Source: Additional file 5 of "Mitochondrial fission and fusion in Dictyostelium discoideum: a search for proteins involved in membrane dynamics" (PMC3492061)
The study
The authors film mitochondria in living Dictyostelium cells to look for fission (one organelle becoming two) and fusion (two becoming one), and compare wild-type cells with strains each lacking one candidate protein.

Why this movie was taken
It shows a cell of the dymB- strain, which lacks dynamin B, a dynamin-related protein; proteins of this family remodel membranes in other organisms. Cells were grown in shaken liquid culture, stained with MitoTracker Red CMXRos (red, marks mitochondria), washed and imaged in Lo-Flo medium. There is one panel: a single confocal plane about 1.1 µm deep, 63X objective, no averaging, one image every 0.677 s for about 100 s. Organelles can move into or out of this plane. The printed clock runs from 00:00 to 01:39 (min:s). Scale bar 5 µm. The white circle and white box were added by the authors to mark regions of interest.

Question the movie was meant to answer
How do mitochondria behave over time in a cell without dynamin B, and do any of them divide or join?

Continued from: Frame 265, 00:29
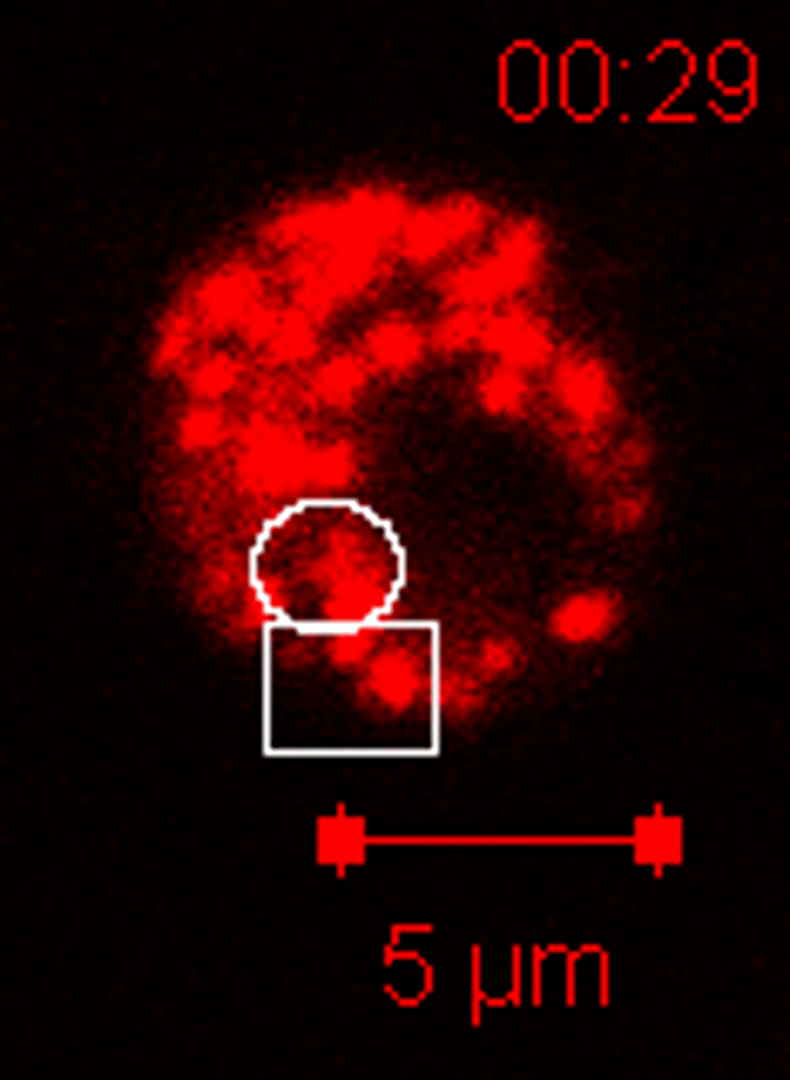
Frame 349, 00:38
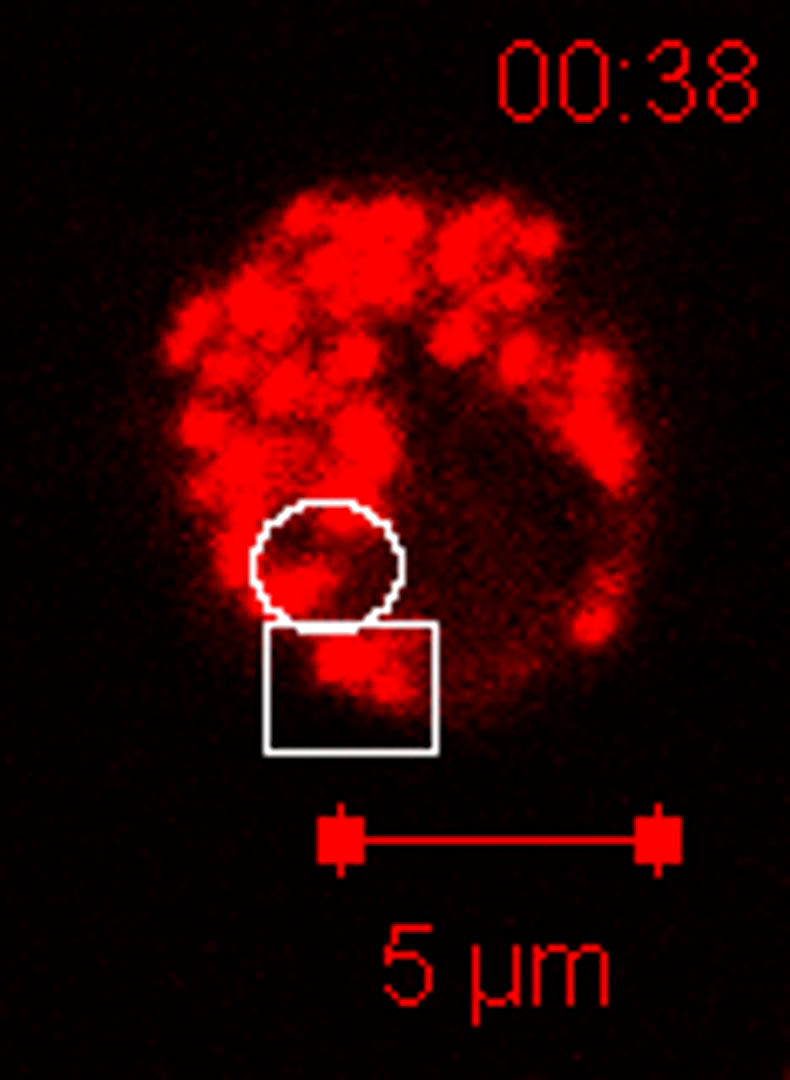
The mutant's mitochondria now give another candidate fission, inside the circle. The lower mitochondrion gains an upper lobe, making an upright body about 1.7 µm long at 00:30. It narrows and bends by 00:32, and by 00:34 a dark gap separates two bodies, which move farther apart. Scission could proceed without dynamin B, but the upper lobe was faint at 00:29, so a second mitochondrion may instead have risen into the plane, touched its neighbour and left.

The lower body then shifts toward the box and joins another there, so contact re-forms and fusion remains unproven. The round mitochondrion near the cell edge had briefly lined up with the oval one through small bodies that later dim.

The arc around the dark interior breaks by 00:32. One mitochondrion stands alone, then moves about 0.7 µm in two seconds toward the side cluster, consistent with microtubule transport. Across the cell, the tip of an inner rod stands off as a separate spot at 00:37 and is then lost, while the rest of the rod swings into the group above. Two round bodies emerge from that mixed mass by 00:38, so they cannot be traced to the rod as daughters.

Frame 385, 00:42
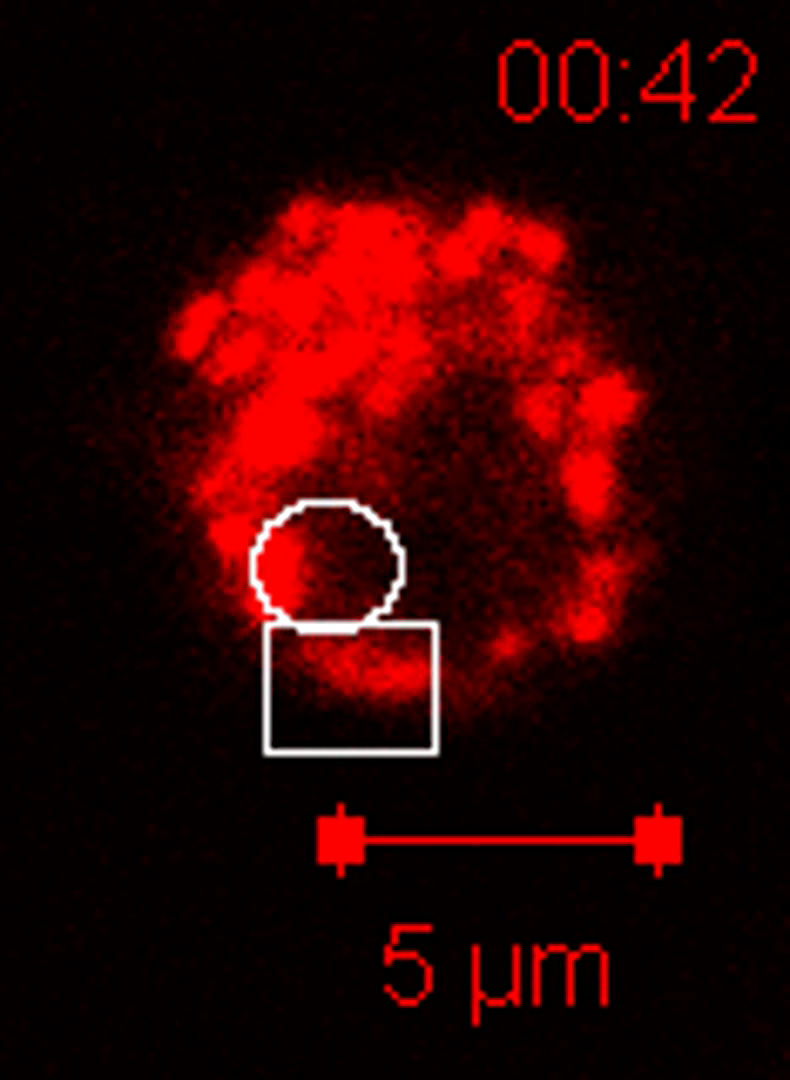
The mutant's mitochondria are being redistributed into a rim around the dark interior, which widens toward the circle. The circled mitochondrion swings upright against the cell margin, while inner ones fade or withdraw into the crowded group. This fits a large vacuole or the nucleus moving into the section and displacing them, though transport could contribute.

Two candidate fissions accompany this. Just above the circle, an upright mass parts by 00:40: its upper portion rounds up, then stretches and rejoins the crowded group, while the lower portion dims. On the opposite margin, a wedge-shaped body narrows and by 00:42 is two bodies about 1.3 µm apart. Either could be scission without dynamin B, but both masses were already lumpy, so packed neighbours parting seems likelier.

Across the inner cytoplasm, a round mitochondrion lines up with another as a rod by 00:40, then blurs and dims by 00:42, so fusion cannot be tested. The boxed group flattens along the cell edge and dims without a clear split.

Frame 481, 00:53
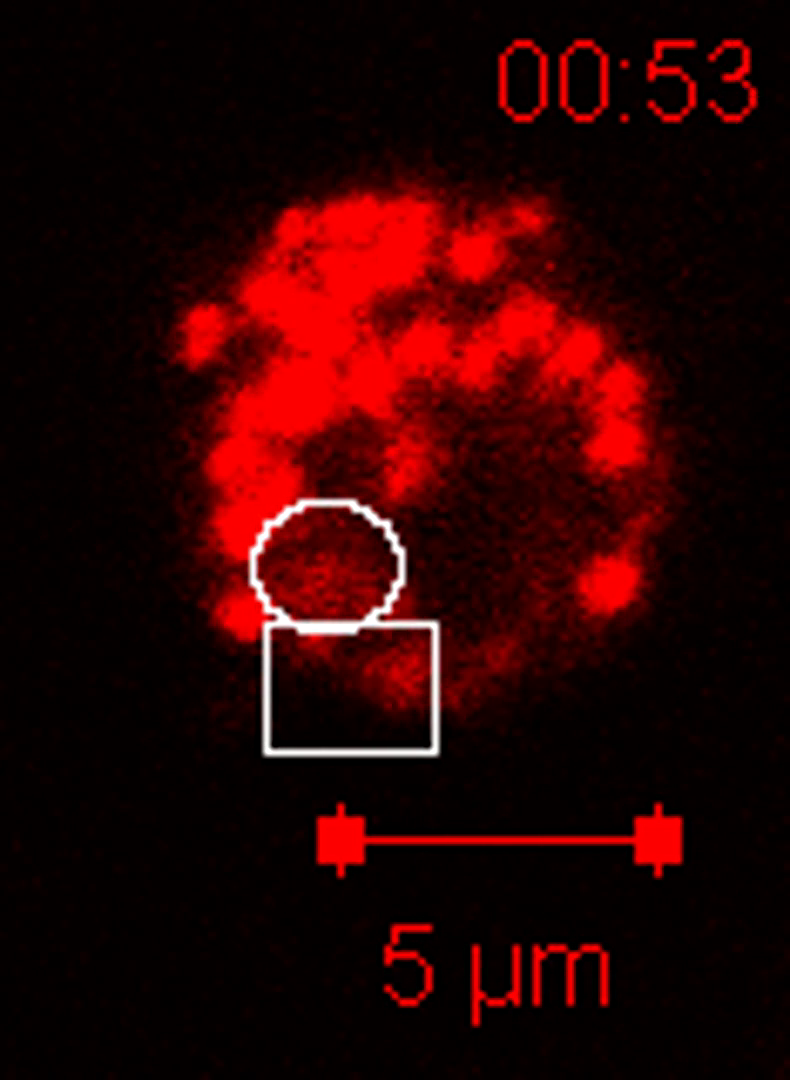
The mutant now gives a persistent candidate fusion, at the margin across the dark interior from the circle. Two small mitochondria, separate at 00:44, touch end to end by 00:48, share a rod about 1.3 µm long through 00:51, and become one round body by 00:53. Approaching, staying together for about five seconds and rounding up would fit merged membranes without dynamin B. The round body covers about 0.95 µm², at least as much as the touching pair (about 0.7 to 0.9 µm²), so one member has probably not simply left the plane; a tethered pair folding side by side could still look the same.

Farther along that margin, the pair read as a candidate fission at 00:42 closes up by 00:44, so separation was not lasting. It forms a column that reopens into beads. Meanwhile inner mitochondria line up as a waisted rod, then resolve into separate bodies, completing a beaded arc around the dark interior, probably packed against an unlabelled vacuole or nucleus.

The circled mitochondrion merges with the side cluster or leaves the plane. The boxed group briefly shows two lumps, then fades, so its division cannot be tested; signal elsewhere stays strong, arguing against general depolarisation.

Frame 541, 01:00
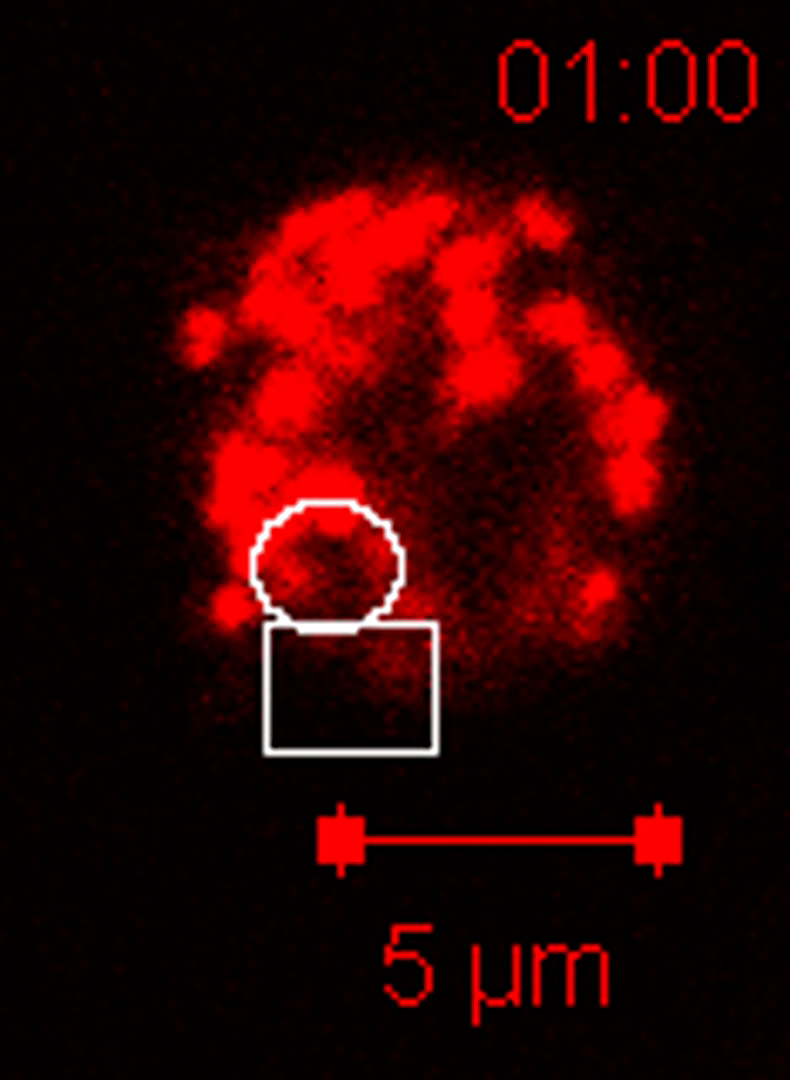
The mutant's mitochondria change partners again, and the arc around the dark interior breaks into two strands. A faint inner mitochondrion brightens as it comes into the plane, then travels about 1.4 µm in three seconds, consistent with microtubule transport, and meets arc members by 00:56. They swing into an inward-pointing column of about three beads that lasts to 01:00. The waists persist, so this looks more like a tethered chain than fusion, while the other strand stays along the margin.

In the circle, a mitochondrion appears without a visible parent, becomes a rod about 1.7 µm long at 00:56, and is a single small body a second later before dimming. No second daughter remains in view, so tilting, or a partner leaving the plane, explains this better than fission. A neighbour from the side cluster then bulges into the circle's upper edge.

The rounded candidate fusion product shrinks and dims without splitting, probably leaving the plane, so its fusion remains untested.

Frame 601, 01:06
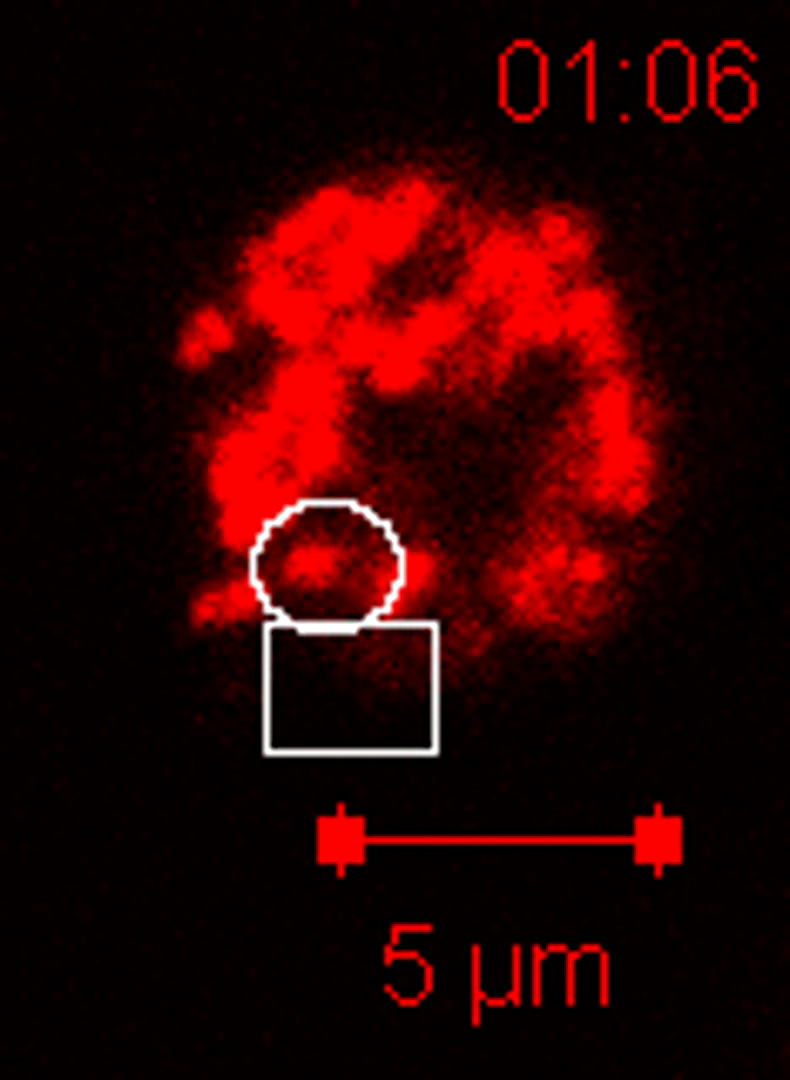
The mutant's tethered chains come apart and re-form with new partners, closing a nearly continuous rim around the upper dark interior. The inward column briefly touches the margin strand at about 01:01, then breaks by 01:02, leaving one small bead behind, which supports the earlier reading of a chain rather than a fused organelle. Its lower two members round into one body, which links through a small bead to the side cluster by 01:04 and then joins the opposite group by 01:05. The bridge stays lumpy, so packing is likelier than fusion.

The margin strand also splits by 01:02. Its lower two beads become one elongated body by 01:05, another candidate fusion, though a slight waist remains.

In the circle, a mitochondrion brightens, briefly forms an arc with the neighbour above, and stands alone by 01:03, fitting contact and release. A second body appears at the circle's edge from about 01:04 without a visible parent, while a diffuse group brightens across the cell, probably entering the plane rather than arising by division.

The cell itself is drawing back from the box. Its margin there lies about 1.2 µm inside its starting line, and even the faint cytoplasmic staining has left the box, so the box has emptied because the cell moved or changed shape, not because its mitochondria divided or moved away alone.

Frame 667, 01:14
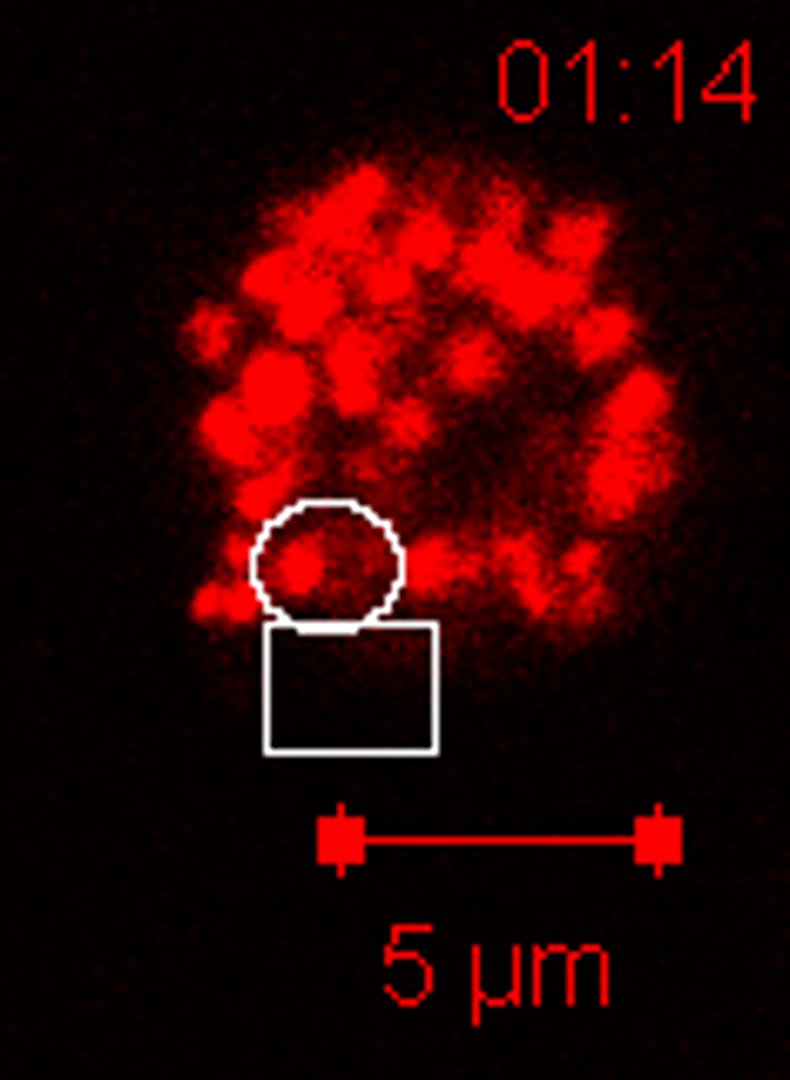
The mutant's closed rim unpacks into mostly round mitochondria of about 1 µm. The bridge between the two groups opens by 01:08, and by 01:14 the side cluster has resolved into several distinct bodies. So many separations within seconds fit crowded organelles spreading apart better than a burst of fission, confirming that the rim was largely packing.

One bridge remnant gives a clearer candidate fission: an elongated body gains a waist by 01:10, its tip pushes into the dark interior on a narrowing neck, and by 01:14 the two parts stand about 1.1 µm apart. Scission without dynamin B is possible, but a tethered pair parting remains plausible. Its entry suggests that whatever excluded mitochondria there is shifting or leaving the plane.

The circle gives a new candidate fusion. A dim second mitochondrion comes into view about 1.2 µm from the resident one at 01:08, their signals join by 01:10 as a rod about 2 µm long, the rod swings upright as a unit by 01:11, and it shortens to one round body by 01:12. Approach, joint movement and a single product are what fusion should look like. The round body covers about 1.0 µm², less than the two separate bodies together (about 1.3 µm²), so one partner turning behind the other or leaving the plane would also fit. On the opposite margin, the earlier candidate fusion product again shows two lobes, weakening that reading.

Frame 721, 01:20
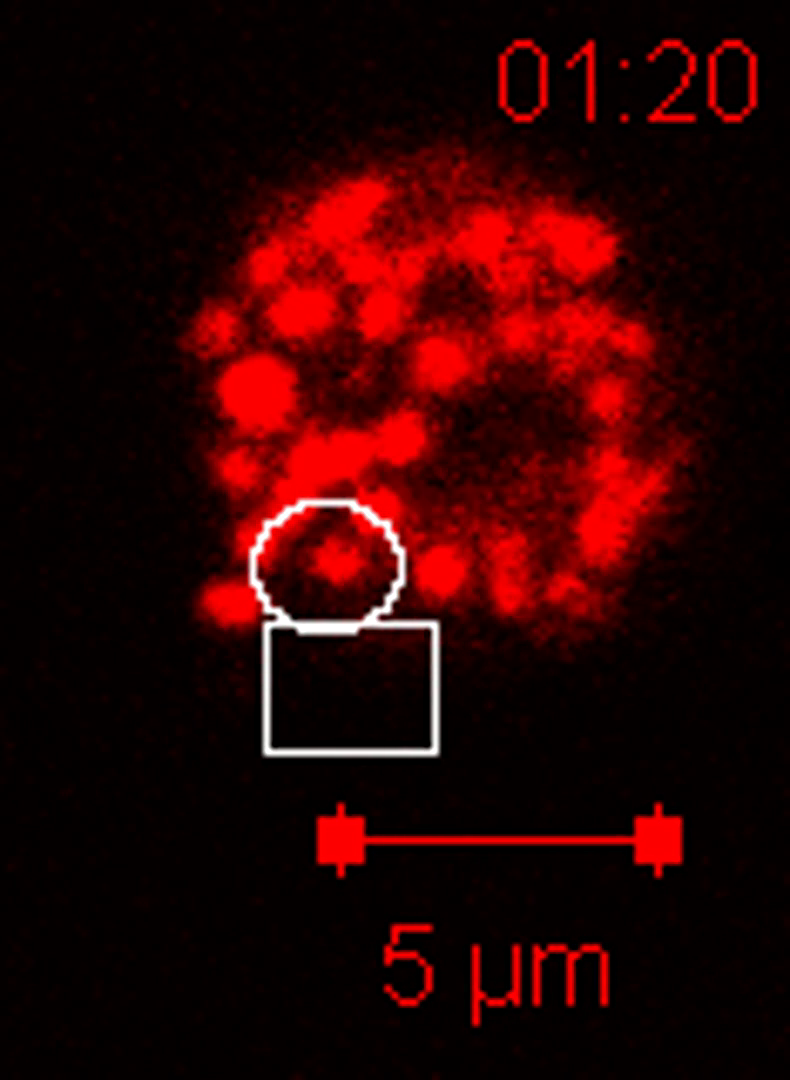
The mutant's mitochondria keep exchanging partners as the side cluster spreads further. A large mitochondrion at the cell margin grows an inward lobed extension by about 01:16, but by 01:20 it is round and isolated. The material beside it has instead lined up with the small inner body as a chain about 2 µm long. The lobed outline and small tip bead suggest tethered neighbours changing partners, though scission from the large organelle and fusion within the chain are both possible.

In the circle, the candidate fusion product shows a second lobe again at about 01:15 and is an oblique rod by 01:16, which weakens that fusion reading, although a new neighbour could have docked instead. By 01:18 two bodies lie side by side with a cleft opening between them. This resembles fission, but the second one lies on the side facing the cluster, where signal already reached the circle's edge, so a neighbour probably touched and let go. By 01:20 only one remains distinct.

Across the dark interior, a thick rod disperses into dim spots, and the margin column fades into smaller pieces, probably through tilting and leaving the plane.

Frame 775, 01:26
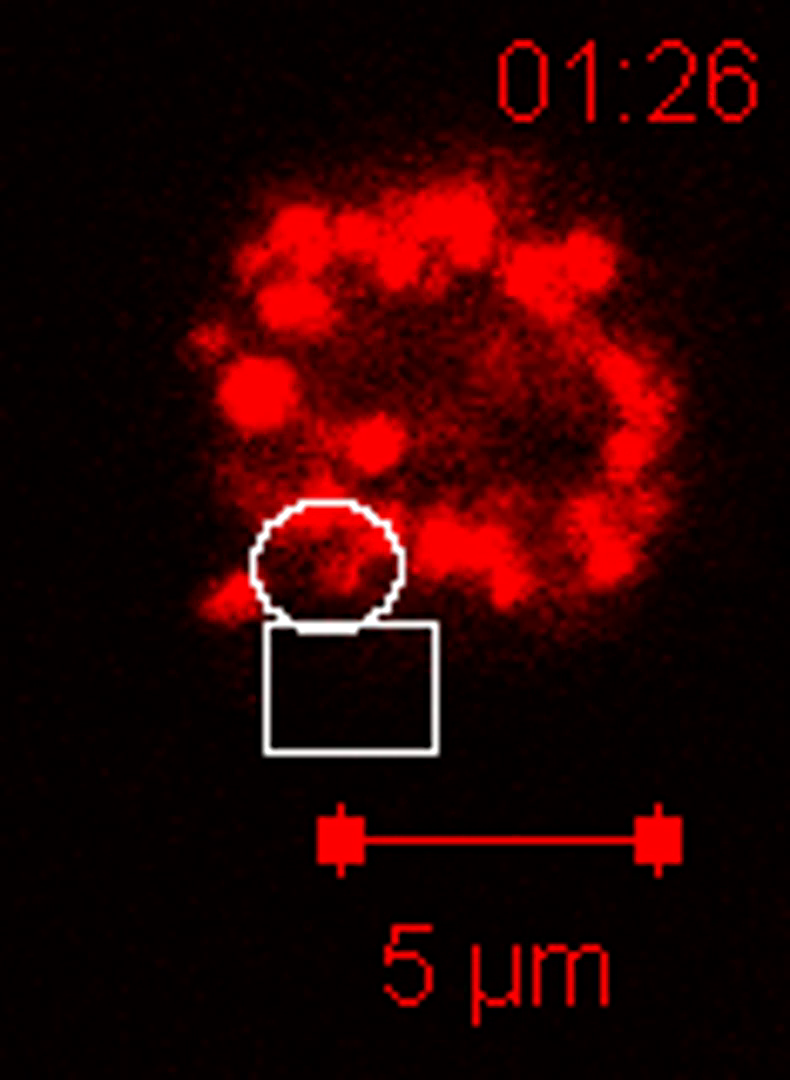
The mutant's inner cytoplasm empties again, leaving most visible mitochondria in a beaded rim. One round inner mitochondrion fades within about two seconds, and spots across the dark interior line up as a short rod that draws toward the margin before it is lost. Displacement by a vacuole or the nucleus entering the section could explain this, with transport contributing.

The chain above the circle parts within one time step at about 01:21: its tip body stays as a single round mitochondrion, while the longer part probably swings down against the circle, where a continuous arc of signal appears along the upper edge in the same step. This weakens the idea that the chain had fused, and fits a neighbour letting go and joining others better than scission.

Beside the circle, two separate mitochondria converge by 01:22 and share continuous signal from about 01:24, forming a body about 1.7 µm long. This is a new candidate fusion, but its lumpy outline also fits tethering. The circled mitochondrion brightens, then dims without dividing. The large margin mitochondrion barely moves, so mobility differs between organelles.

